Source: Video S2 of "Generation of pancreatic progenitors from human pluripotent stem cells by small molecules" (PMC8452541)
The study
The authors treat human pluripotent stem cells with different doses of CHIR99021 (CH), a small-molecule inhibitor of GSK3 that activates canonical Wnt signalling, and test how the dose affects which cell type they become.

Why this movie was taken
It follows the kinetics of SOX17, a marker of definitive endoderm, in live cells at one CH dose. The cells are the human embryonic stem cell reporter line RUES2_GLR, which carries a SOX17-tdTomato knock-in, so red fluorescence reports SOX17 expression. They were given 3 µM CH in RPMI medium for 24 h, then RPMI with B-27 minus insulin supplement. Single panel, red channel only; unlabelled cells are not visible. Time-lapse from day 2 to day 3 of differentiation; the frame interval and exact start time are not stated. No clock or scale bar is visible in the frames supplied.

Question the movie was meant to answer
Does SOX17 reporter signal change over this period, and if so when, and in how many cells and where in the field?

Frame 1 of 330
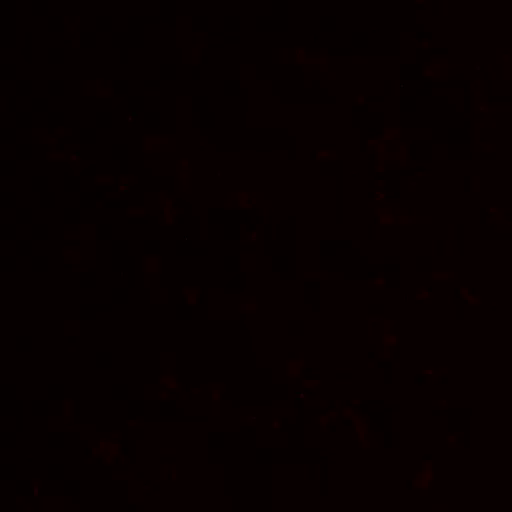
These are human embryonic stem cells leaving pluripotency, with tdTomato knocked in to report SOX17. In pluripotent cells generally, CH blocks GSK3, so β-catenin escapes degradation and works with TCF/LEF factors to switch on primitive-streak genes such as Brachyury, EOMES and MIXL1. From that mesendoderm-like state, cells can become mesoderm or definitive endoderm; Nodal/SMAD2/3 signalling with EOMES favours endoderm and SOX17, and the strength and duration of Wnt signalling help tip the choice. Here the 3 µM CH pulse ended after 24 h, and no Activin or Nodal is listed, so any endoderm would probably rely on signals the cells make themselves. The movie asks whether, when and in how many cells SOX17 comes on.

At the start, around day 2, the population has essentially no strong SOX17 reporter expression: the recorded field is nearly black. Only strong brightening reveals a few dozen weak, scattered spots, with no coherent SOX17-positive territory. Some may be cells just starting to express SOX17, others autofluorescent dead cells, and heavy compression prevents me from separating them. Because tdTomato must be translated and mature, SOX17 transcription could already be under way in cells that still look dark. The unlabelled majority is invisible, so the positive fraction cannot be measured.

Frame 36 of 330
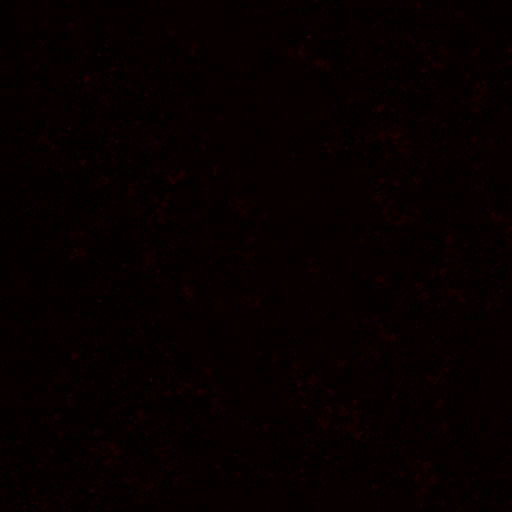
SOX17 has still not come on strongly anywhere: the recorded field remains almost black, about a tenth of the way through the movie. The weak sources keep their places, though, and many resolve into groups of several cell-sized spots. That makes them real objects rather than noise. My earlier count of a few dozen was probably too low, because compression had hidden detail at the start; for the same reason, the apparent gain in spots now cannot be read as new cells switching on SOX17.

The groups shift shape slowly while staying local. One ring of spots in the upper right loses its open centre and becomes a compact patch, while the neighbouring group forms an open arc. Live cells rearranging within clumps could do this, as could drifting, autofluorescent dead clusters. If they are early SOX17-expressing cells, their grouping might reflect shared ancestry or local Nodal signalling, but only sustained brightening would support that.

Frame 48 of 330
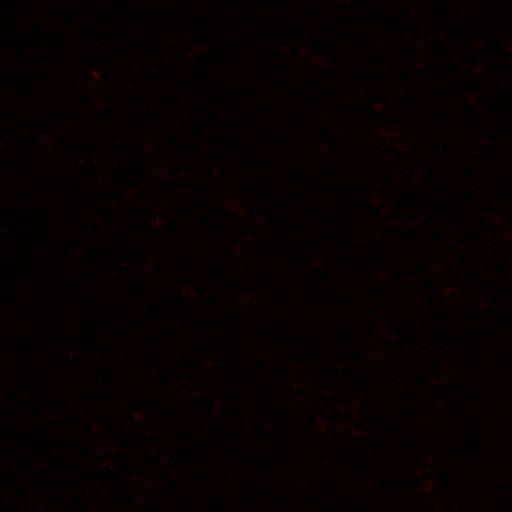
SOX17 still has not come on strongly and the field stays almost black, but a few single cells are beginning to stand apart from the weak groups. Besides the small source near the upper left, faint compact spots rise steadily at the upper right, lower right and lower left, each reaching about twice the background fluctuations. Several isolated spots brightening together over successive images favour cells starting to express SOX17, although each is still faint enough to be a dying cell or debris moving into focus.

The weak groups do not brighten with them. The open arc at the right breaks into a few short pieces while the compact patch above it stays put, as cells loosening within a clump would do. Only two new images are recorded in this interval, each held for six frames, so the speed of the change and the gaps between pieces cannot be trusted. If these groups are reporter-positive at all, their SOX17 level is holding low, and there is no sign yet of local signalling recruiting neighbours. The time needed to make and mature tdTomato could still hide a recent start.

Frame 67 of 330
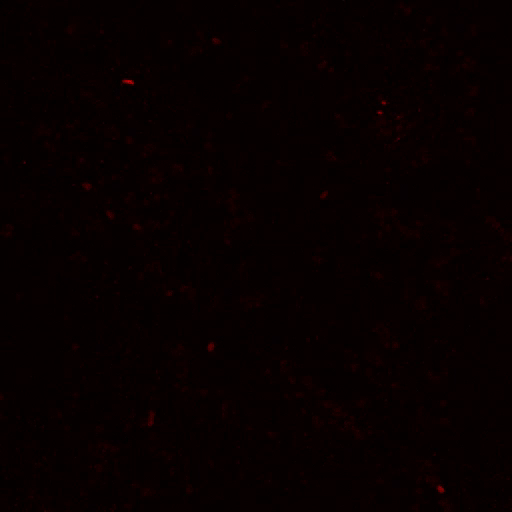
SOX17 is now coming on in single, scattered cells: roughly ten compact, cell-sized sources stand out in the recorded field, which was almost uniformly black before. The upper-left source brightens about threefold over four successive images while shifting rightward by a few of its own widths. That fits a motile cell accumulating tdTomato better than static debris. Others, near the centre, lower left and lower right, brighten with less displacement.

The upper-right source brightens, flattens into a compact bar, then gives way to two small, equal, dimmer spots a short way apart. That is how metaphase and early separation would look, so one of the first SOX17-positive cells is probably dividing, although a cell breaking into two pieces is not yet excluded.

The bright cells are mostly separate from one another, and the weak groups remain dim. This favours cells crossing the SOX17 threshold individually, perhaps because they differ in Wnt history or Nodal/SMAD2 activity, over a wave spreading from the groups. Since tdTomato must be made and mature before it shines, transcription began somewhat earlier.

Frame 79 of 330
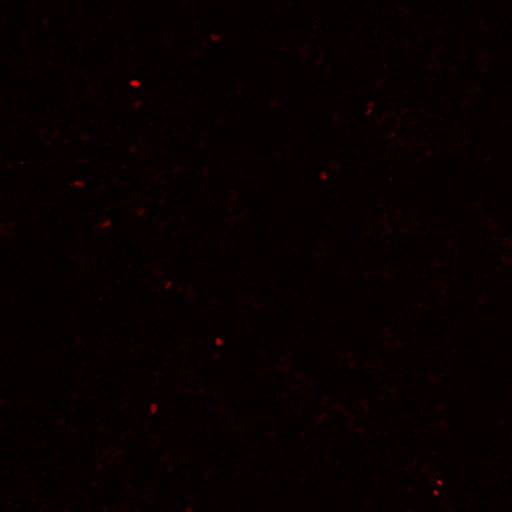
SOX17 expression is building in single cells: most sources that stood out last time persist and look brighter, and about a dozen now show without enhancement. A new one has come up just below the bright upper-left cell. Sustained signal in the same objects supports tdTomato accumulating in living cells.

These cells also move independently. The one right of centre and the one at the lower left travel upward, one at the left edges outward, and the upper-left cell continues rightward. Such differing directions argue against stage drift and fit active migration, as expected of mesendoderm-like cells that have loosened their epithelial contacts.

Cell division accompanies this early expression. The lower-right cell flattens into a thin bar and then becomes two compact, equal spots, as in metaphase followed by separation. The two upper-right spots stay equal and close together and do not shed further pieces, which favours daughters over fragments there too.

The weak groups have not brightened in step, and the diagonal one at the lower right looks more broken up. Onset therefore still looks cell by cell, probably reflecting differing Nodal/SMAD2 or Wnt histories, with no spreading front.

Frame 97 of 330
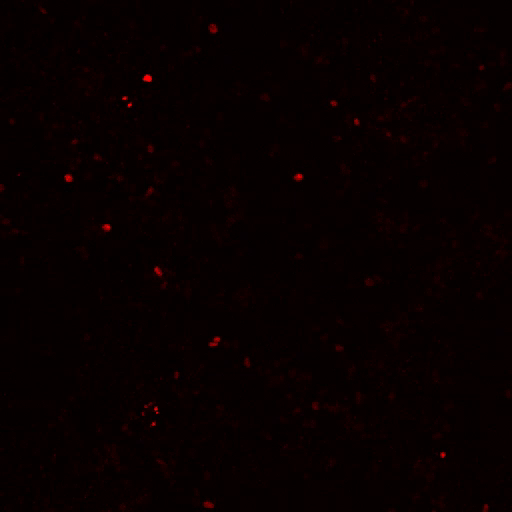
SOX17-positive cells are dividing, and some are dying, while the reporter keeps building. The tracked cells brighten further, and roughly 25 to 30 sources show without enhancement, still scattered with no front. Many of the new ones are faint, suggesting staggered, cell-by-cell onset.

The upper-right pair moves several cell widths apart and both members brighten, so that early division succeeded. Two more cells probably complete mitosis. The one below the bright upper-left cell condenses into a compact bar, then resolves into two small bright spots; the one just left of centre narrows and brightens, then becomes a close pair. If tdTomato sits in the nucleus or on chromatin, this fits chromosome condensation and segregation, so part of their sudden brightness is packing, not new SOX17. The lower-right pair also separates, until the lower member reaches the bottom edge of the field. Positive numbers can therefore grow by proliferation as well as new onset.

The lower-left cell instead breaks into several bright fragments that spread into a ring. That suggests apoptotic nuclear breakup, perhaps because insulin-free medium gives weak survival signalling, though the cause is not visible.

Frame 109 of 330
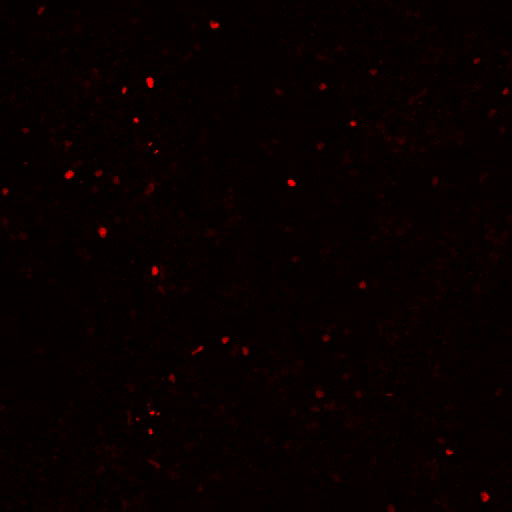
SOX17-positive cells are increasing through both new onset and division. The suspected division below the bright upper-left cell now looks convincing: its two small spots move several cell widths apart, and each stays compact and bright, as separating daughters would and dying fragments would not. The pair left of centre also parts, one member rounded and the other stretched into a bar. Just below the upper-left daughters, a third, dimmer cell resolves into two tiny close spots, probably another anaphase. Daughters keep the signal, but inherited tdTomato could account for that without continued SOX17 transcription.

Separately, weak cells at the right edge and lower right brighten, and roughly 35 to 40 sources now show, still scattered with no front. This fits staggered, cell-by-cell onset. The lower-left fragments draw closer but never re-form a nucleus, supporting apoptosis. The cell at the bottom edge vanishes, probably by leaving the field. The recording updates in jumps, so division times cannot be measured.

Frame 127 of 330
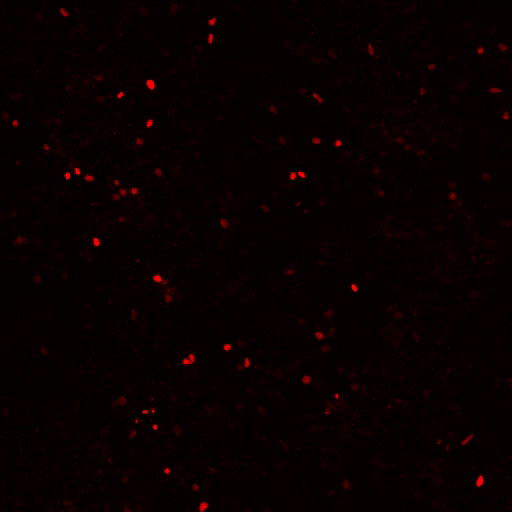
Mitosis now adds clearly to the SOX17-positive count, alongside continuing cell-by-cell onset. The bright central cell, the one near the top edge and the bright cell at the left each split into two compact spots that stay bright. The central daughters swing around each other without dispersing, unlike apoptotic fragments. The two tiny spots below the upper-left daughters have parted and broadened into ordinary dim nuclei. That supports anaphase, and suggests chromatin packing briefly raised their brightness, if tdTomato is nuclear.

Not every close pair comes from division: left of and below centre, the bar-shaped cell and a separate cell approach until they nearly touch, showing active migration. Four spots gathering at the left probably combine a division with converging neighbours.

Many weaker cells also become visible, bringing the total to roughly 60, still scattered without a front. Inherited tdTomato can explain bright daughters, but newly visible cells away from dividing ones fit continued SOX17 activation. The lower-left fragments remain broken.

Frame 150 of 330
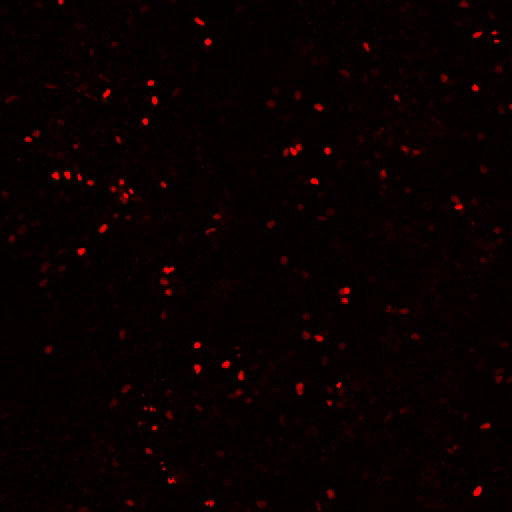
SOX17-positive cells multiply quickly over this interval while dimmer ones keep emerging. The clearest mitosis is in a weak cell just left of centre: its broad nucleus condenses into a bright bar, splits into two parallel bars, then relaxes into two dimmer daughters. This metaphase-to-anaphase sequence strengthens the case that tdTomato marks nuclei or chromatin, and that packing, rather than extra SOX17, causes the brief flash. The bright upper-left cell, the one at the left and the one right of centre also split, and two short parallel bars near the upper-right corner look like another anaphase.

Migration reshuffles neighbours too. The central daughters part, and the upper one forms a tight trio with other cells, so that cluster is not a single clone. The pair left of and below centre separates again, so its contact was transient.

About 90 sources now show, still with no spreading front. Weak cells appearing away from obvious divisions suggest continued onset, probably alongside tdTomato maturation. The lower-left fragments remain broken, and small specks near the cell below them may mark another death.

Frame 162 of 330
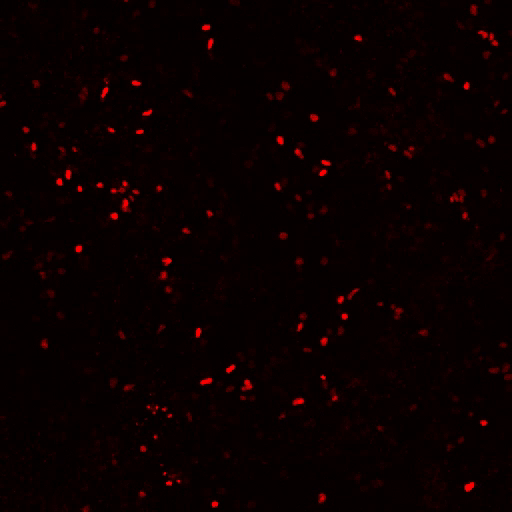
SOX17-positive cells are now mainly moving and spreading out, with fewer clear new divisions than in the last interval. The tight central trio comes apart into separate cells, while two bright cells just to its right approach until they touch. The stacked cells at the upper left and the small group below and right of centre also loosen, several of them becoming elongated. These opposing moves, without any shared drift, fit individual mesenchymal-like migration and weaken the idea that groups mark stable SOX17 niches.

The paired bars near the upper-right corner broaden into two adjacent bright nuclei, confirming that mitosis finished. At the lower left, the suspected second dying cell breaks into smaller pieces and the older fragments scatter further, so apoptosis probably continues.

Roughly 110 to 140 sources now show. The rise is mostly in dim nuclei, consistent with ongoing onset or tdTomato maturation, still with no front. Only two new images are recorded here, so a short mitosis could pass between them, and the apparent lull in division is not firm.

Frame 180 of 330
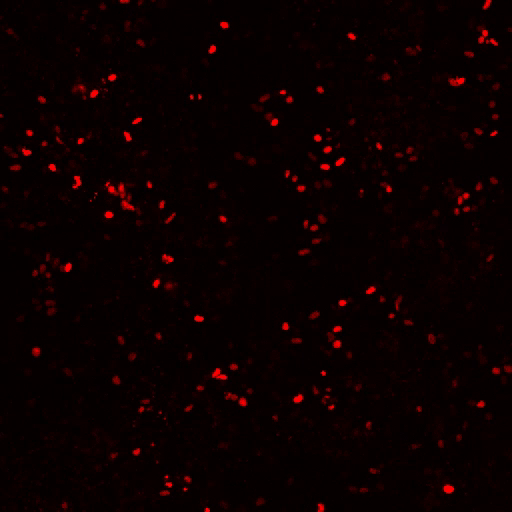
SOX17-positive cells keep accumulating: roughly 150 to 180 sources now show. Much of the gain comes from dim nuclei becoming distinct, including a loose group near the left edge, a faint pair above centre and several at the right. Neighbours brightening together could reflect shared ancestry, similar signalling or tdTomato maturation. Bright and dim cells remain intermixed, so there is still no spreading front.

Division also continues. A modestly bright cell in the upper left gives way to two compact, side-by-side spots, probably an anaphase. A nucleus left of centre narrows to a thin bar, which could be a metaphase plate or simply a stretched, migrating cell.

Migration keeps reshaping neighbourhoods: two bright cells at the upper right converge, while the right-hand cluster opens into separate nuclei. New tiny specks beside the upper-left cluster suggest another apoptosis, and the older lower-left fragments fade and disperse, consistent with debris breaking down or leaving focus. Reporter-positive gain therefore still outpaces visible loss.

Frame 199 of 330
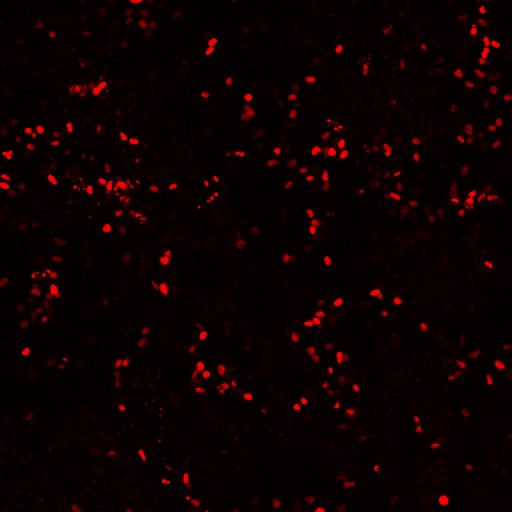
SOX17-positive cells keep increasing, to roughly 200 to 250 sources, but death now becomes a more obvious counterweight. Left of centre, a compact bright cell stretches into a bar, breaks into a ragged cluster of small pieces, then strings out into separating beads. That is how apoptotic nuclear breakup looks, and unlike mitosis it leaves more than two unequal bodies. New specks among the cells above and right of centre, and around the crowded left cluster, suggest further deaths. Insulin-free medium could weaken survival signalling, but crowding or phototoxicity could also contribute.

Division continues beside it. Just above the dying cell, a separate rounded nucleus narrows to a bar and becomes two equal, compact spots, probably an anaphase. The paired spots in the upper left have separated and broadened into two ordinary nuclei, confirming that earlier division. Just right of the left cluster, another close, compact pair parts, probably as new daughters.

Dim nuclei near the top-left edge and across the right side become clearer, consistent with continuing onset or tdTomato maturation. Positive cells are denser in some neighbourhoods, yet bright and dim nuclei remain mixed, with no advancing front.

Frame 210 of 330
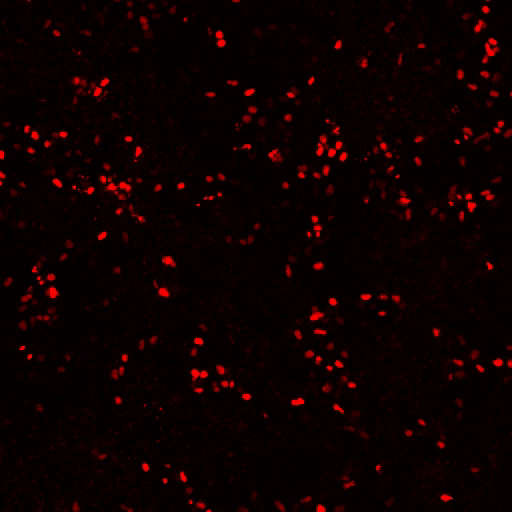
SOX17-positive cells keep gaining through division, with further accumulation to roughly 230 to 270 sources. The lone bright cell at the lower left becomes two compact, equal spots, probably new daughters. A short bright bar among the cells below and right of centre could be a metaphase plate, though a stretched, migrating nucleus would look similar.

Left of centre, division and death sit side by side. The two compact spots relax into ordinary rounded nuclei, as daughters do after mitosis, while the string of small beads beneath them persists and still fits apoptotic breakup.

Dim cells near the centre resolve into a short arc of separate nuclei, through division, movement or tdTomato maturation. Elsewhere, several close pairs meet or overlap while other groups loosen, so active migration continues to mix bright and dim cells, with no front. The image refreshes only once here, so the speeds of these events are unknown.

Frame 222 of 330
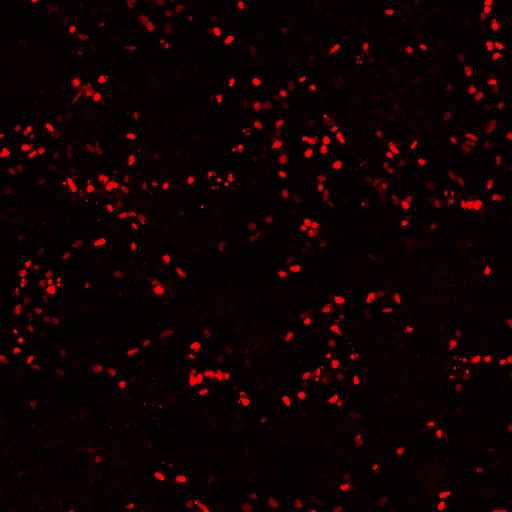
Death among SOX17-positive cells becomes more widespread here, yet the positive population still grows, to roughly 270 to 300 sources. Near the right edge, toward the bottom, a loose group that held ordinary nuclei is now surrounded by small, unequal specks. Similar fragments appear among the cells below and right of centre and near the top right, all fitting apoptotic breakup. Left of centre, the two daughter nuclei move apart and small beads from the dying neighbour lie between them, making a ring-like set; one daughter now looks irregular, so whether both survive is uncertain.

Division offsets some of this loss. The bright cell near the bottom edge becomes two close bodies, and two tiny parallel bars in the right-hand cluster look like anaphase. The suspected metaphase bar below and right of centre shows no clear split and becomes wedge-shaped, so it was more likely a stretched nucleus.

Surviving cells keep rearranging: some line up in short rows and others form a rosette, possibly through transient contacts. Bright and dim nuclei remain mixed, with no front.

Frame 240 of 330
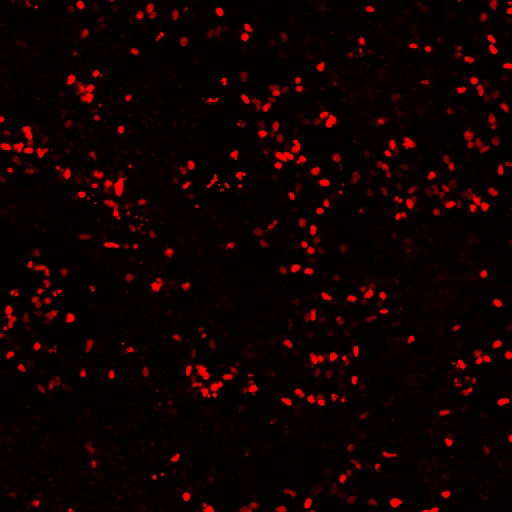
SOX17-positive cells are now mostly rearranging, while division and death continue side by side. The total rises by about a tenth, to roughly 300 to 340. The rosette near the centre compacts, then opens into a loose file of separate nuclei, and the tight bright row at the right edge also comes apart. Such groupings therefore look like passing contacts between motile cells, not stable SOX17 niches.

Death spreads to new places. Small specks replace part of the row of nuclei below the left cluster, and a cell in the lower left gives way to a ragged body with fragments. The ring-like set left of centre becomes an irregular string of pieces between brighter nuclei, supporting continued apoptosis there.

Just below the former rosette, bright nuclei meet, then lie as a separating pair beside a dimmer third, which could be a division or simple passage. Dim nuclei remain among bright ones with no front, and the large dark area right of centre stays unrecruited, although reporter-negative cells could fill it.

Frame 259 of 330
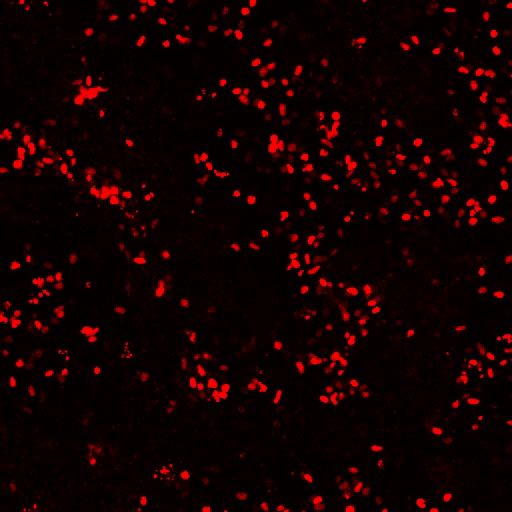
SOX17-positive cells still increase, to roughly 370 to 400 sources, and the clearest gain is between the central group and the right-hand cluster. Nuclei that were sparse or dim there become numerous and bright, so the two groups now nearly merge. Continued SOX17 expression, tdTomato maturation, division and inward migration could all contribute. Because dim cells were already present among bright ones, this looks more like local filling-in than an advancing front.

Some cells also gather: the upper-left cluster draws into a compact, irregular clump, and nuclei in the left cluster pack into a short row. Adhesion may be holding them together, although earlier groups came apart again.

Death continues alongside. The ragged body in the lower left becomes a patch of small beads, supporting apoptosis there, and near the bottom edge a bright cell gives way to a wider spray of specks. The dark area right of centre remains largely without reporter-positive cells, so expression is still patchy across the field.

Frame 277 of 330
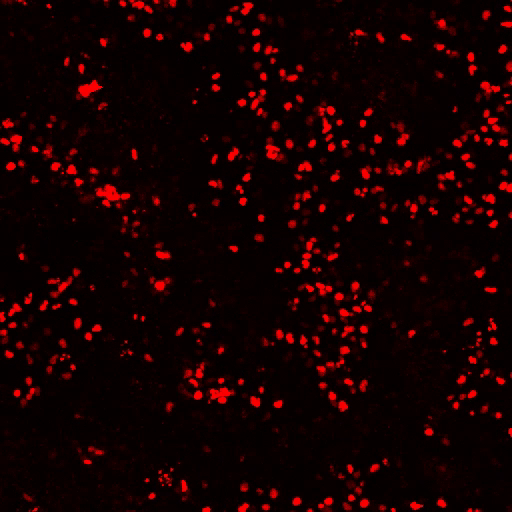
SOX17-positive cells continue to accumulate, to roughly 400 to 440 sources, mostly by filling in neighbourhoods that already express the reporter. The group below and right of centre becomes denser with bright nuclei, as continued expression, tdTomato maturation, division and migration could all produce. In the dark area beside it, a few dim nuclei persist and one or two look slightly clearer, but no bright front enters. Reporter-negative cells could still occupy that space.

Contacts differ in how long they last. The compact clumps at the upper left and left hold together, which favours real adhesion there, or dying cells sticking together. Meanwhile, a tight trio in the lower left separates into individual nuclei, and cells nearby line up in a diagonal file.

Death probably continues: two mottled, ragged bodies appear between the central and right-hand groups, although overlapping, out-of-focus nuclei could look similar. The bead patches at the lower left and near the bottom edge persist, so cleared debris is not keeping pace with fragmentation there.

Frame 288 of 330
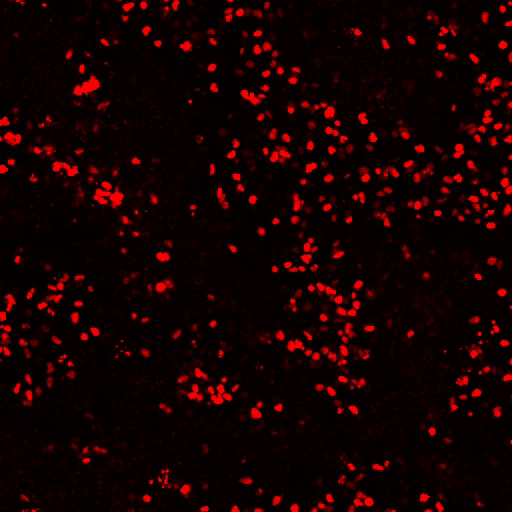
SOX17-positive cells mainly rearrange over this interval, and their number rises only slightly, to roughly 420 to 460, within counting error. Below and right of centre, nuclei spread into a curved file around a dimmer interior, and the diagonal file at the lower left breaks into separate nuclei. The bright row below centre also loosens. These look like motile cells making and releasing contacts. The left clump opens into several lobes, weakening my case for lasting adhesion there, while the upper-left clump holds together.

Of the two mottled bodies between the central and right-hand groups, one now resembles several neighbouring nuclei, so overlap may explain it better than death. New specks around a nucleus at the lower right do suggest apoptosis. A bright bar near the right edge gives way to a rounded nucleus without a clear daughter pair, so division there is unproven.

The dark area keeps only a few nuclei, mostly dim, so SOX17 expression remains patchy. The image refreshes only once, hiding event speeds.

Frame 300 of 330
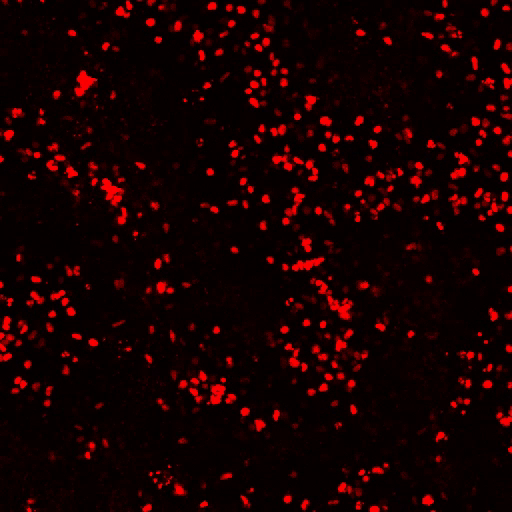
SOX17-positive cells gather more tightly in several places, while their number stays near roughly 410 to 470, within counting error. Below centre, the loose row closes in two steps into a straight, nearly continuous file. Just beneath it, the curved file collapses into a diagonal chain ending in a dense clump, losing its outline around the dimmer interior. The left clump, which had opened into lobes, also draws together again, so I discounted adhesion there too readily. In other work, endoderm cells regain E-cadherin-based contacts as they mature, so stickier contacts are plausible, but unlabelled neighbours squeezing cells into line could look the same.

Death probably continues: small specks appear at the left end of the old curve and in the sparse region up and left of centre, and the bead patch near the bottom edge persists. The dark area right of centre still holds only a few nuclei, although dense positive groups border it, so proximity alone has not visibly spread SOX17 expression.

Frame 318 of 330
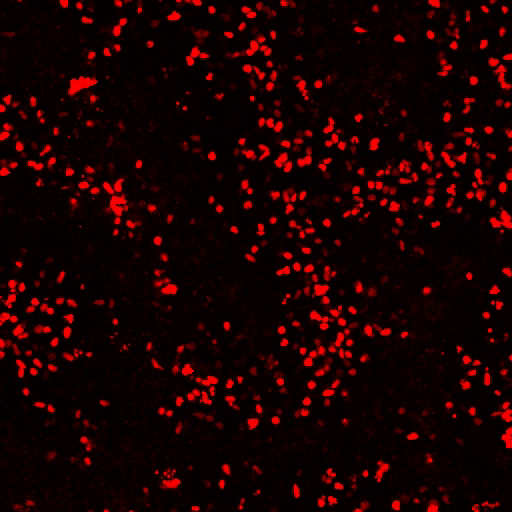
SOX17-positive cells release most of the tight contacts I described last time while their number climbs again, to roughly 490 to 540 sources. Clumps opening makes their members easier to count, but the area filled by the reporter also grows, so part of the rise is real. Below centre, the straight file breaks up first; the diagonal chain beneath it briefly gathers into a steep clump, then opens into separate nuclei. The file was therefore a passing alignment of motile cells, and my suggestion of maturing endoderm adhesion is weakened there. The upper-left clump stays compact while changing outline, and the left clump spreads into lobes around a dense core, so contact strength probably varies, though dying cells sticking together remain possible.

Between the central and right-hand groups, bright and dim nuclei now form a nearly continuous band, through migration, division or further reporter accumulation. Its lower border stays ragged, and the dark area beneath still holds only scattered, mostly dim nuclei. Fresh specks at the lower left and in the bottom-right corner suggest continuing apoptosis.

